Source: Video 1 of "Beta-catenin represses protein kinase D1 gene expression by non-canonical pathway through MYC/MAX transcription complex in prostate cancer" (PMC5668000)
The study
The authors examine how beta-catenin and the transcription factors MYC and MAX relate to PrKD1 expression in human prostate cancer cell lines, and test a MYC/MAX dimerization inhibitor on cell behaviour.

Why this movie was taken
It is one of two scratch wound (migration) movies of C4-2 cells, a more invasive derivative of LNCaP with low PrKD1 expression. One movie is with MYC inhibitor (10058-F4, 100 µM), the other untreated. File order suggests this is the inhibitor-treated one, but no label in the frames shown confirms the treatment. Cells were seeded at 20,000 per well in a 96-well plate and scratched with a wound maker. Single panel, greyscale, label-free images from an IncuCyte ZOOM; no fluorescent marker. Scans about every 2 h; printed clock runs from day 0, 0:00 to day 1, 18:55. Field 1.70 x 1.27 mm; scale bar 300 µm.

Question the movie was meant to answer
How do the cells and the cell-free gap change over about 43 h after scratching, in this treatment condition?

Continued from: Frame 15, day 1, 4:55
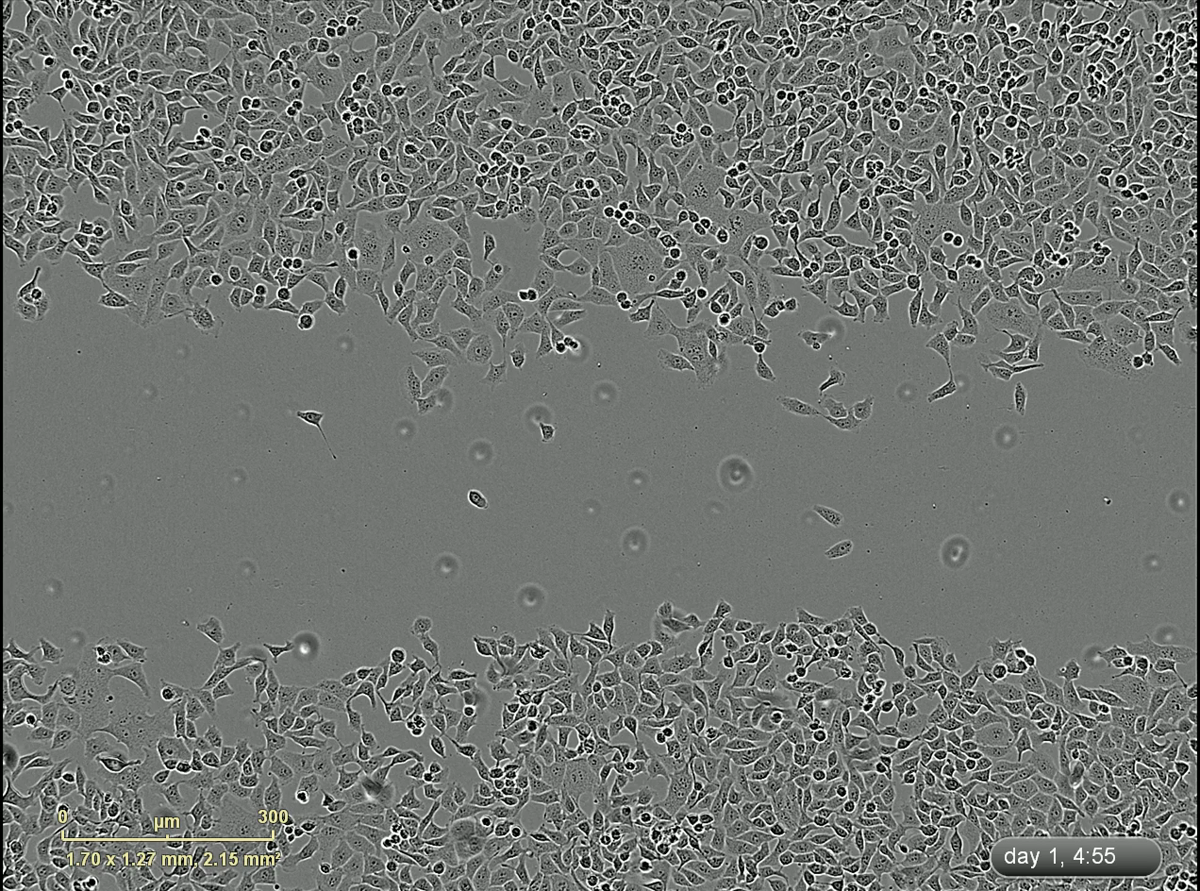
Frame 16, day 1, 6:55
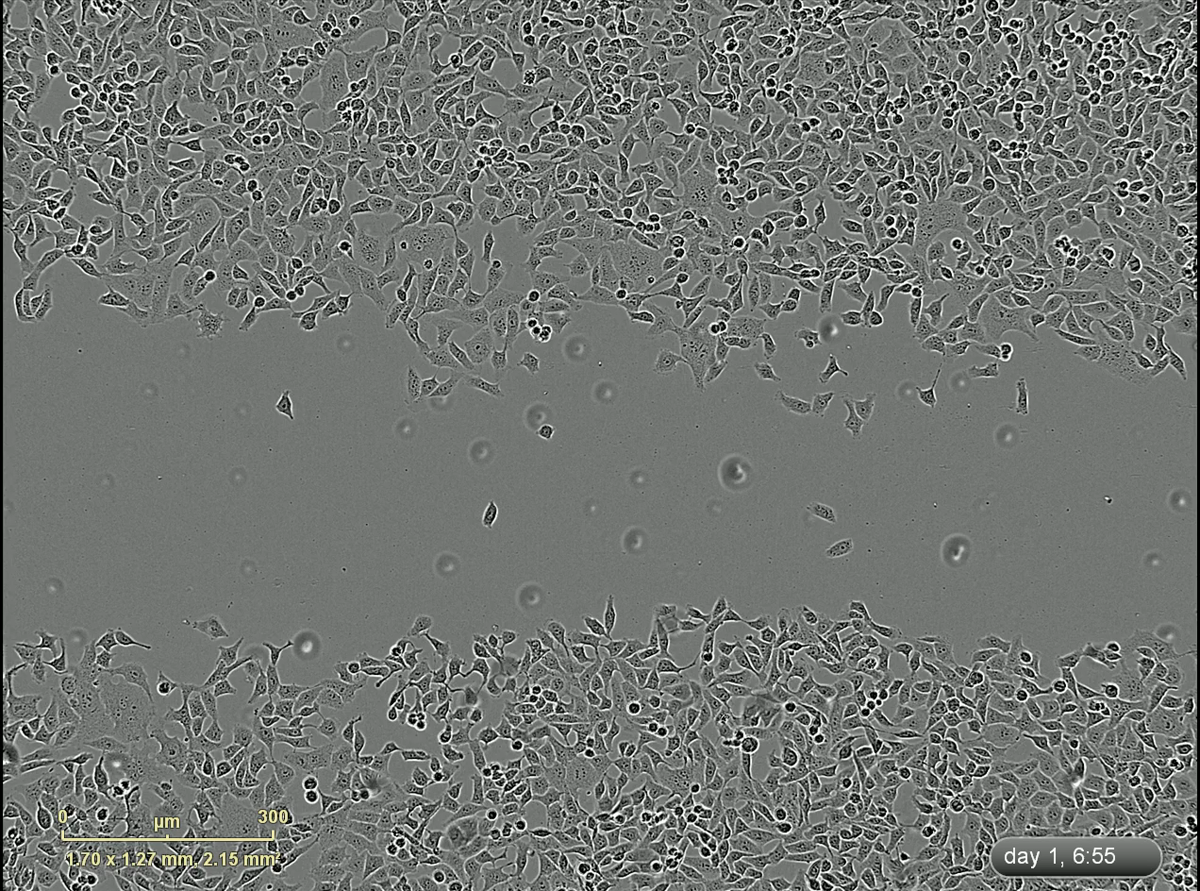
The forward cells are loosening their contacts faster than they gain ground, so after another two hours the main margins are still nearly static. The four-cell group splits into two pairs only tens of micrometres apart. To its right, the tethered forward cell has come free and shortened, keeping a thin process that no longer reaches its neighbour. This suggests that link was a weak adhesion or retraction fibre, unable to pull cells forward together.

The isolated spindle cell moves about 40 µm, draws in its long tail and becomes compact, so its rear adhesions can release. The compact, bright cell I thought might be entering mitosis has instead re-elongated and crawled roughly 25 µm without dividing, which favours temporary loss of adhesion. The presumed sisters barely move.

Near the large flat cell, more round cells have flattened while others appear nearby, including a bright doublet among the forward cells at right. Division therefore probably continues. Behind the split group, many margin cells lie lengthwise along the gap, perhaps from crowding, which would not help closure.

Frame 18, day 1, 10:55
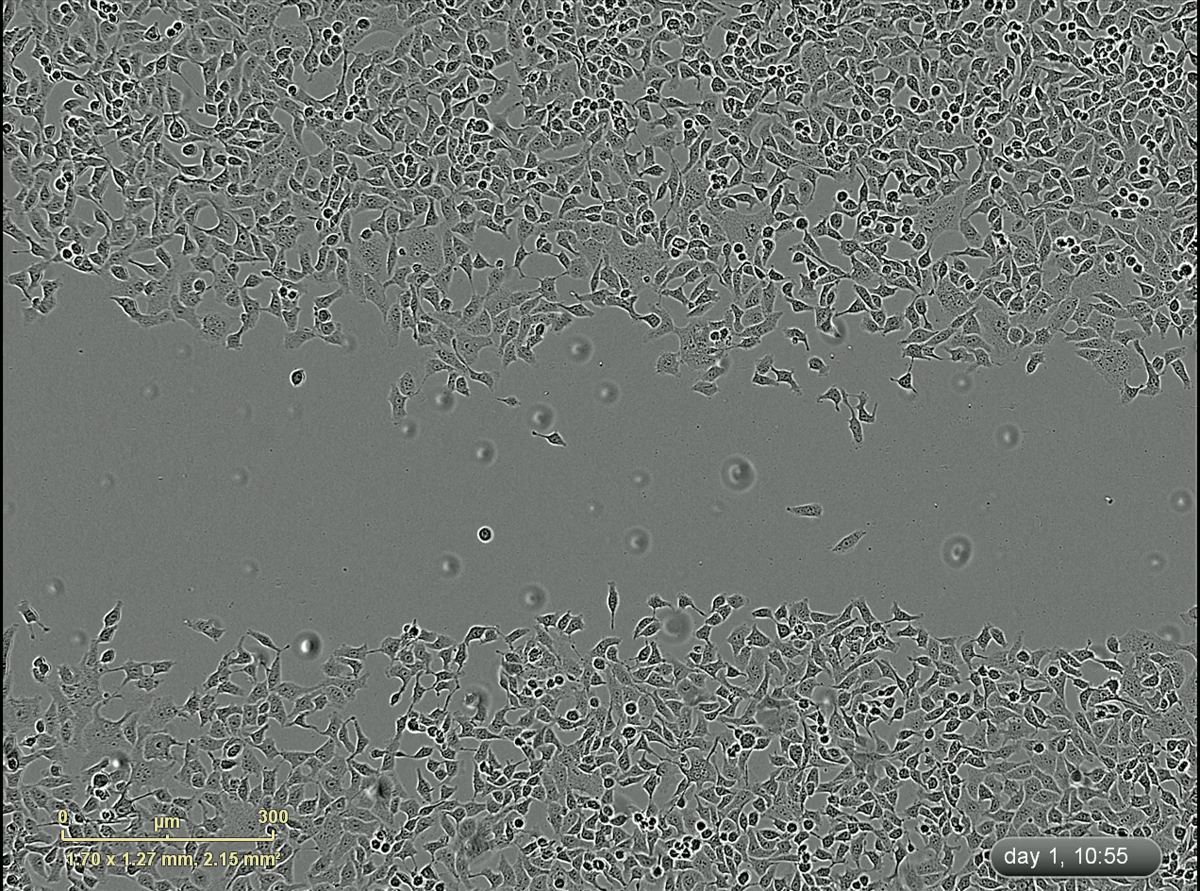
The forward cells swap partners instead of advancing together, so four more hours of crawling leave the main margins nearly static. One of the two pairs from the split group breaks up. One member joins the other pair in a three-cell chain, while its former partner probably drops back to cells nearer the margin. Weak, quickly renewed cadherin contacts could explain this. The elongated cell at far right also heads back toward the margin, about 45 µm. The forward cell I described as freed again touches the edge by its thin process, helped by margin cells moving up to it.

The gap cell whose mitosis I had doubted rounds progressively and is now a near-perfect circle. Mitotic entry is plausible again, but it has not divided, so detachment remains possible. The isolated spindle cell lengthens, then shortens, ending about 40 µm nearer the upper margin. The presumed sisters lengthen and drift slightly apart.

The bright forward doublet at right is no longer distinct, probably having re-spread, while rounded cells persist elsewhere. At lower left, a few spindle cells push ahead individually.

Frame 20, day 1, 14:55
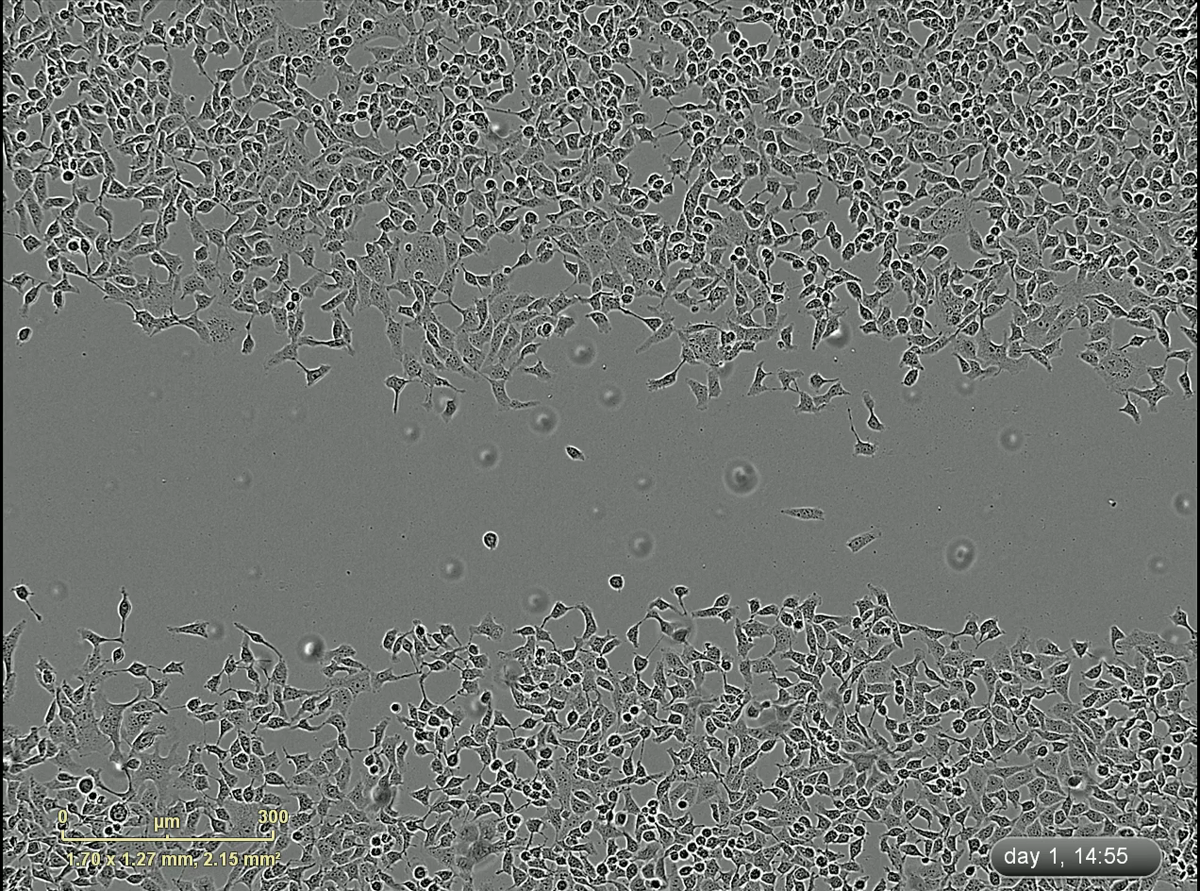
The cells behind the margins begin to draw apart, while those ahead still break contacts and crawl alone. In both sheets more cells shrink to angular or rounded bodies joined by thin processes, and bare space in the upper sheet grows from roughly 1.5 to 2.5% in four hours, probably as cells contract and loosen their contacts. The main margins gain little, mostly through small advances by single forward cells.

In the three-cell chain, one member moves across to the neighbouring group by 12:55. The remaining two then separate, and the outer one advances about 25 µm trailing a thread roughly 40 to 50 µm long, probably a retraction fibre. The forward cell tethered to the edge is now pressed against cells that caught up with it.

The round cell in the gap has stayed round for four hours without dividing, and its outline is now slightly less regular. Because mitosis usually takes about an hour, my revived reading of normal mitotic entry looks weaker; poor adhesion or mitotic arrest fits better. A spindle cell at the lower margin crawls about 30 µm out, then rounds, for reasons still unclear. Another gap cell drifts about 35 µm, mostly along the gap. The isolated spindle cell, compact at 10:55, reaches the upper margin and re-spreads, touching it by a thin process, so rounding in the gap can be reversible. Born in the gap on day 0, it has moved nearly 300 µm toward this margin since 12:00 that day. The presumed sisters drift slightly farther apart.

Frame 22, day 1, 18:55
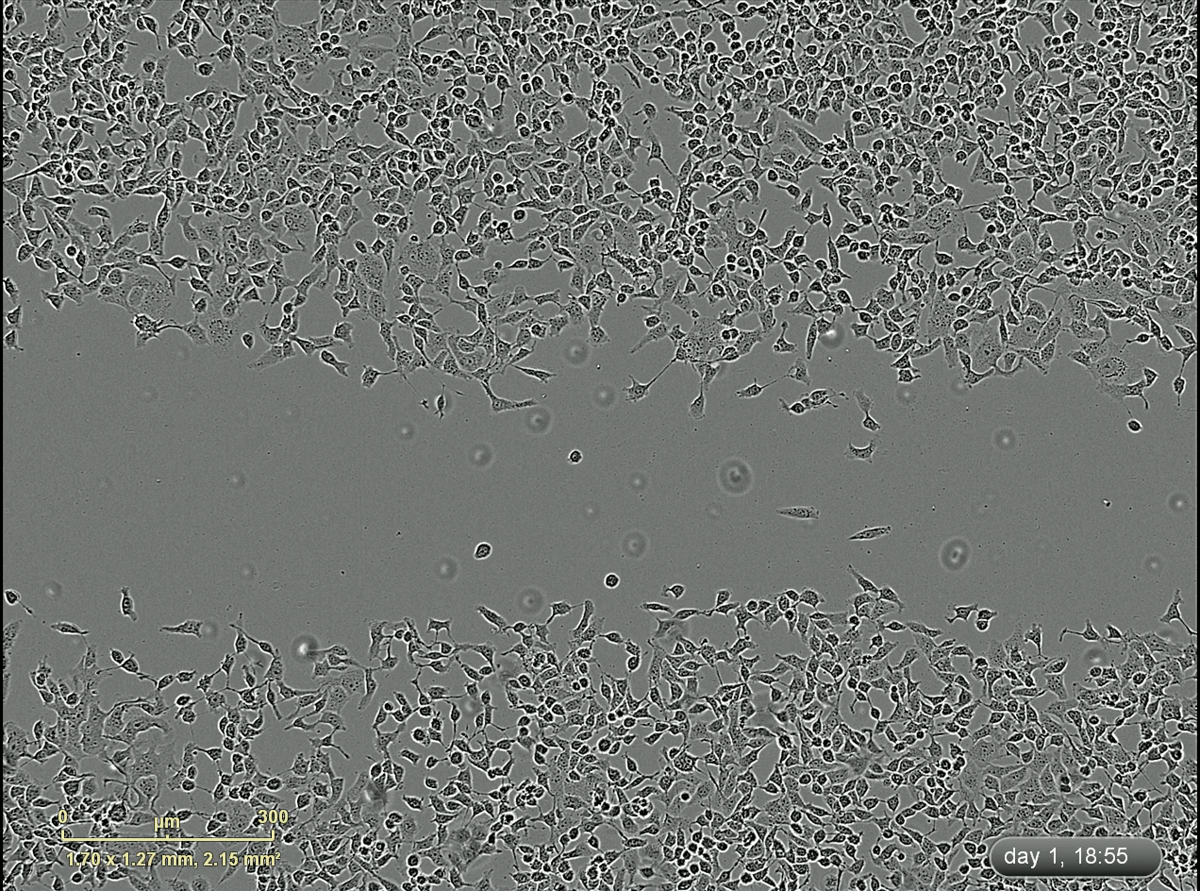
The sheets themselves are coming apart, and the gap stays open at 43 h. Behind both margins, many cells that earlier touched along most of their borders have drawn in to small, bright-rimmed bodies linked by thin processes, and bare space in the upper sheet reaches 3 to 4%. In the untreated movie at the same clock time the sheets stay tightly packed, with bare space below 0.5%. Because those cells are denser and should exhaust their medium sooner, stress from the drug is the likelier cause, although this is one well of each.

The round gap cell still has not divided after about eight hours; it is now slightly oval and about 15 µm nearer the lower margin, so normal mitosis is very unlikely and weak adhesion more plausible. The cell that rounded near the lower margin remains round, and the gap cell nearest the upper margin also becomes compact. The presumed sisters stay elongated, so isolation alone does not explain rounding.

At upper right, a forward cell crawls roughly 25 µm out and rounds, keeping a thin thread behind. The outer cell of the broken chain absorbs its thread and re-spreads without advancing, while the neighbouring group tightens into a cluster. One forward cell farther left shrinks to a ragged body, leaving fragments nearby, and may be dying. The cells thus remain motile, but rarely turn movement into closure.

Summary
C4-2 cells can close a scratch by spreading, crawling and dividing, but advance depends on cells keeping their polarity toward open space. Over the first 6 h they re-attached and flattened. A round cell in the gap divided by 2:00, and its daughters separated and crawled. By 18:00, spreading and probable divisions had joined scattered islands into near-continuous sheets, while the margins gained only tens of micrometres.

Between 19:48 and 22:55 the view slid about 830 µm along the same scratch, so half of the cells can be followed across the break. One daughter born in the gap is among them: it wandered until 12:00, then crossed nearly 300 µm to reach the upper margin by 14:55 on day 1. Bright doublets kept appearing and re-flattening, suggesting continued mitosis past 27 h, while most forward cells made and broke contacts without building a front. From about 12:55 on day 1 the sheets loosened: cells contracted and bare spaces opened between them. Some isolated cells rounded, and the gap was still open at 18:55.

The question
The movie answers largely, for one well. In the stretch seen throughout, the gap narrows from about 600 µm to 475 µm at 18:00, 435 µm at 22:55 and 355 µm at 43 h, about 6 µm per hour, through spreading, single cells and small clusters. The cells stay motile and probably keep dividing, so neither process is abolished. The supplement names Video 1 as the inhibitor movie, though only file order ties that name to this file. In the untreated movie the gap goes from about 660 to 395, 330 and then 125 µm, about twice as fast. Slower closure under the inhibitor is therefore visible, but the untreated well began denser (about 33% against 25% cover), and over the first 18 h cover grew by a similar factor in both, 1.7-fold and 1.8-fold. One well each cannot show how much of the difference is MYC inhibition, or whether it acts through motility, growth or toxicity.

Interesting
1. The sheets loosen late: bare space in the upper sheet rises from about 1% at 22:55 to 3 to 4% at 18:55 on day 1, as cells shrink to bodies joined by thin processes. The untreated sheets stay packed, below 0.5%, although denser, which argues against medium depletion and for delayed drug stress or weakened adhesion. 10058-F4 causes apoptosis in ovarian cancer cells (PMC4160551), so early toxicity is possible. I am sure of the change and fairly sure it is treatment-related. Vehicle and washout wells, with viability and cadherin staining, would test this.

2. One gap cell stayed round for about eight hours without dividing, and others rounded nearby, yet the daughter that crossed the gap was compact at 10:55 and re-spread at the margin. Poor adhesion seems likelier than mitotic arrest, with moderate confidence, though early death is possible. A histone reporter and a caspase dye would distinguish them; extra matrix coating should rescue poor adhesion.

3. Large, flat cells persist at the upper margin and barely move while smaller cells explore. They are present before the view shifts and also in the untreated movie, so they are not a drug effect. They could be polyploid or senescent, and might anchor the edge; the identity is a guess. DNA content, senescence staining and single-cell tracking would test it.

